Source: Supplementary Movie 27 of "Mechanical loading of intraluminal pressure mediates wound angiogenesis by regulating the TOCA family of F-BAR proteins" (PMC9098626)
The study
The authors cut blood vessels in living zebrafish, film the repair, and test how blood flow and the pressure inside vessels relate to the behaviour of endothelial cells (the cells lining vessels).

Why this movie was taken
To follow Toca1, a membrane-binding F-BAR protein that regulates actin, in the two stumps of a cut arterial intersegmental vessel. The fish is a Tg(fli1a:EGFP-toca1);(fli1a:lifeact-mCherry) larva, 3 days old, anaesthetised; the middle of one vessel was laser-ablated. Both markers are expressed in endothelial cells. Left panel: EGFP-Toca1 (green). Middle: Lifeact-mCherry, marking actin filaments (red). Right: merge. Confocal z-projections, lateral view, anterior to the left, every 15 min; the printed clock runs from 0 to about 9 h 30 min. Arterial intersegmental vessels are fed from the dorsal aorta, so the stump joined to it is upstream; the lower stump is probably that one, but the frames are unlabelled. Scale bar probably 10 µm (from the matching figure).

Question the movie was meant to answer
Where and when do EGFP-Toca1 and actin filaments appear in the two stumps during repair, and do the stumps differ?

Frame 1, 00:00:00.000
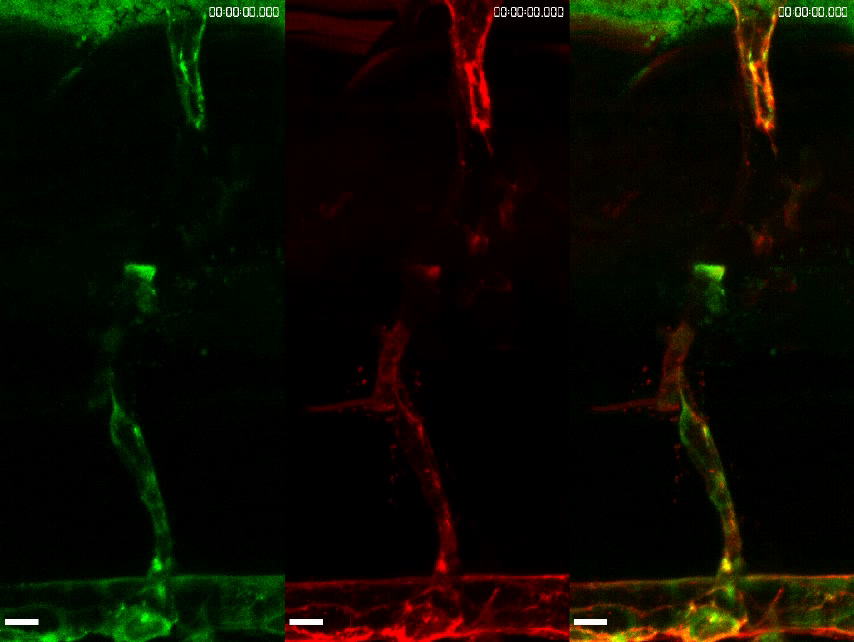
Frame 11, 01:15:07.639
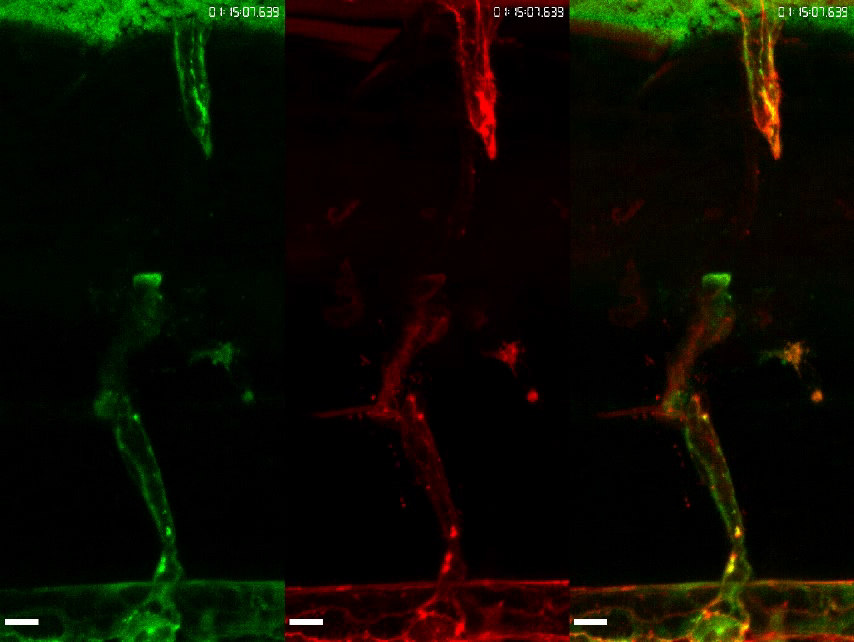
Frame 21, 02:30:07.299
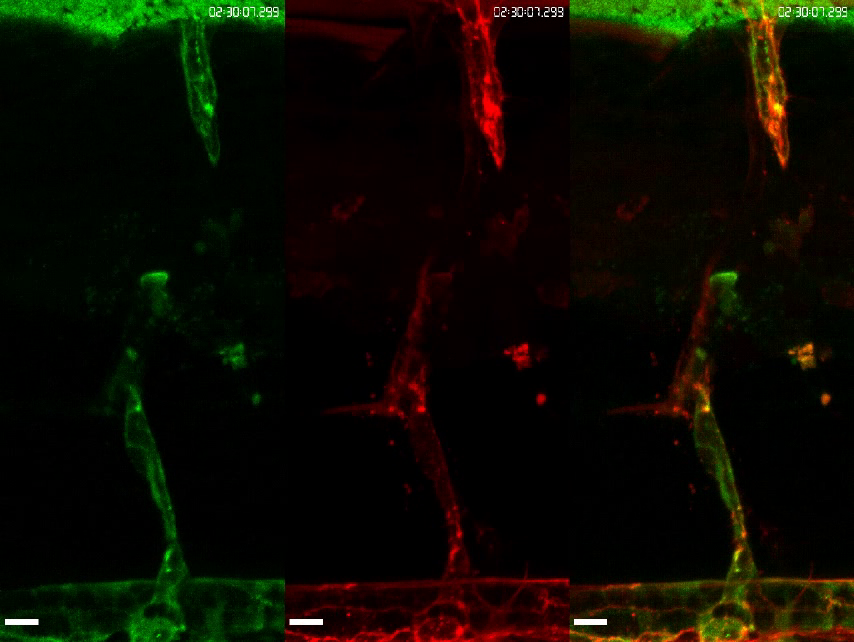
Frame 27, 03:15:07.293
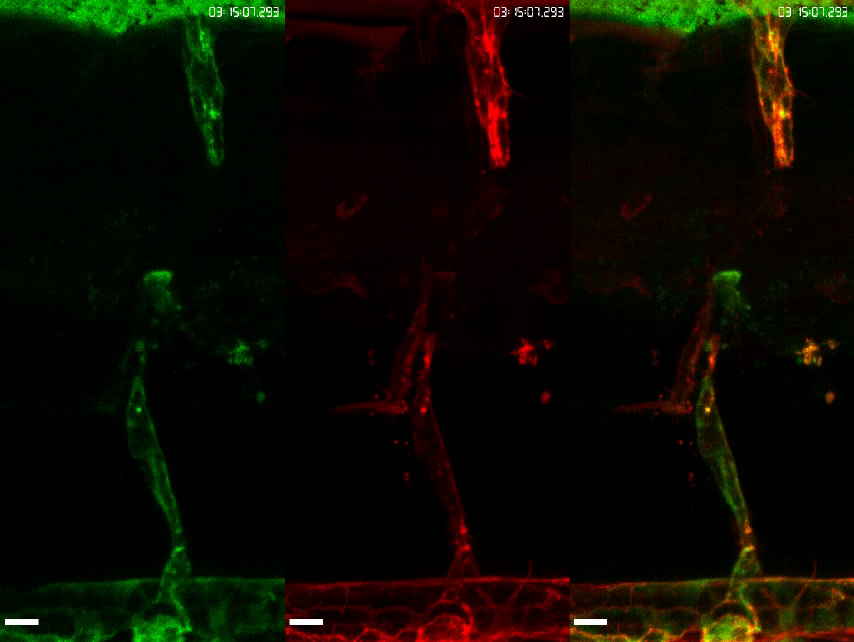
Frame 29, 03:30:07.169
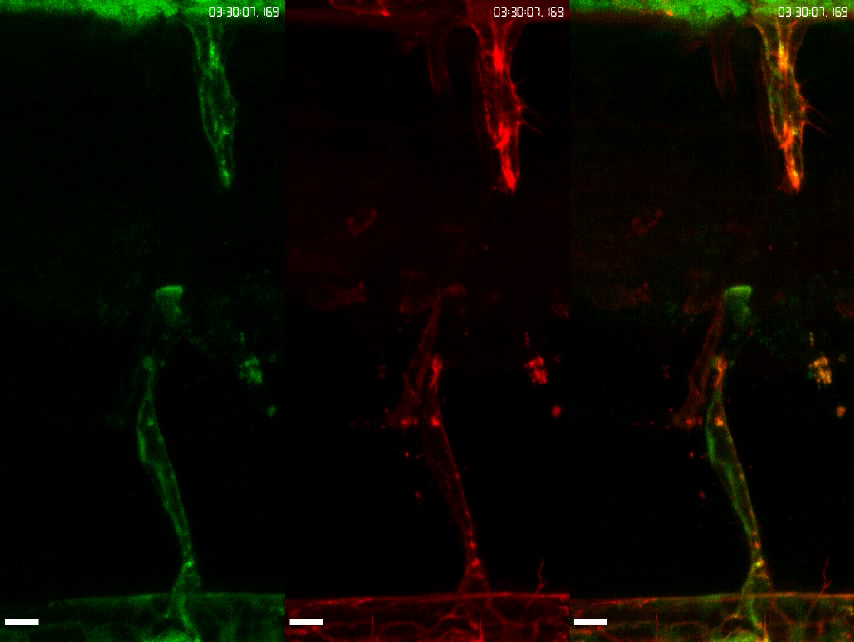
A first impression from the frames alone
A Lifeact-positive, Toca1-poor cell grows along the repairing vessel, possibly a lymphatic sprout. Seen: a dim Lifeact column with little EGFP-Toca1 starts from a horizontal arm. It becomes fibrous, holds a tapered tip beside the fragment around 4:15-5:30, sends a finer strand upward from about 6:30, and by 8:30-9:30 runs parallel to the upper shaft. A faint strand lay on much the same route during the first hours. Established: at about this age lymphatic cells leave the horizontal myoseptum and migrate along arterial intersegmental vessels. Inference: a second vessel-forming cell uses the wound corridor while the artery in it is interrupted. Both reporters use fli1a, so the missing Toca1 signal could mean mosaic silencing, lower promoter activity or real exclusion. A vessel remnant fits poorly with late upward growth.

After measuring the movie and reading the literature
Companion cell beside the wound predates the cut
In one fish, a dim actin-labelled cell beside a cut artery, possibly a young lymphatic cell, was already there before the cut; its upper strand faded and became visible again during repair, but the film cannot tell regrowth from thickening or a focus change.

What cannot be tested comes first: there is one fish, no lymphatic marker and no z-stack. Cell identity and true regrowth stay unproven.

The first reader's dim second cell is real. A red column rises from a horizontal arm about 50 µm above the aorta and lies beside the lower stump at all 39 time points. It is Toca1-poor: green/red is at most 0.19 from frame 15, against 0.77-2.57 in the stump, although the stump pixels were selected for green and inflate the contrast. Patchy transgene expression would look the same as exclusion.

The interpretation needs one correction. The paper's Fig. 9a shows this fish before the cut, and the red arm and dim strands left of the artery are already there (judged by eye). A strand also crosses the gap at about 2 h 15 min. So this is not a new sprout attracted into the wound.

The upper strand does change. Its middle part passes threshold along at least 30% of the route in 11 of 12 time points of frames 3-25, at most 30% in 11 of 12 of frames 27-49, and 60-90% in 8 of 8 of frames 63-77; the control strip stays at 0-10%. The bright front gains about 25 µm from 6 to 9.5 h, unevenly.

Is that regrowth? Evidence is split. For it, the uppermost part faded by frames 23-27, before the first stage jump, and the strand is strong after frame 61 with the arm out of view. Against it, the low window largely matches the first loss of the arm, which follows a stage jump; both recover together; the uppermost part reappears at frames 41-49, ahead of the front; and a static tissue spot falls after frame 61, so depth was not constant. A process that persisted and thickened, or a focus change, is somewhat likelier than true loss and re-extension.

A lymphatic cell from the horizontal myoseptum is the likeliest identity, by level, reporter, route and age. Among the other movies, 0 of 5 show such a column, though a companion could be hidden there; 2 of 5 show a clear fli1a-positive band meeting the cut vessel.

The paper shows but does not discuss the cell. The nearest opened paper, PMC9042226, already reports lymphatic migration along these arteries, continuing after arterial ablation. What might be new is only the fading and return of an established process. Repeating the cut with lyve1b or prox1a and full stacks would decide.

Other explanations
On origin: a fresh sprout recruited into the wound corridor, about 5-10%; contradicted by the pre-injury panel and by a strand crossing the gap at about 2 h 15 min.
On the strand's change: a persistent process that thins and thickens, or focus/field change, together about 60%; for and against as listed above.
On identity, other than lymphatic (about 60%): mural cell or fibroblast about 15% (the paper says most aISVs have mural cells at 3 dpf; but these are not normally bright for fli1a reporters, established knowledge); arterial remnant or sleeve about 10% for the column as a whole, more likely as a contributor in frames 1-13 (against: pre-injury presence outside the artery wall, low green); macrophage, nerve or other about 15% (passing macrophages last single frames, the column lasts 9.5 h).
On low Toca1: mosaic or weak transgene expression explains it as well as real exclusion; untested.

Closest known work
PMC9042226 (passages opened): lymphatic cells leave the horizontal myoseptum and migrate along arterial intersegmental vessels; after laser ablation of the artery's endothelial cells, with mural cells remaining, lymphatic migration progressed, and the artery regrew rapidly. Same: lymphatic-type process beside a laser-cut aISV. Differs: lyve1b reporter and 2 dpf there. Left as possibly new: only the fading and return of a process already in place, in one unmarked cell.
Not opened, search results only: PMC10350186 (mouse collecting lymphatics regenerate after injury); PMC6881116 and PMC6881115 (zebrafish cardiac lymphatics, development and injury response). Six searches of open titles and abstracts in all.

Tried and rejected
Early retraction speed: not given, because debris and macrophages cross the route in frames 1-25. Maximum-intensity kymograph: contaminated by the downstream stump and the fixed green fragment, replaced by ridge prominence. Arm disappearance as biology: rejected, follows stage jumps. Static background as proof against drift: withdrawn, the spot falls after frame 61 and so may show a depth change. Timing link to arterial closure: seen by eye only, not measured, withdrawn. Toca1 exclusion: needs a second green reporter. Movie 20 side branch below the stump: different vessel, not a repeat.

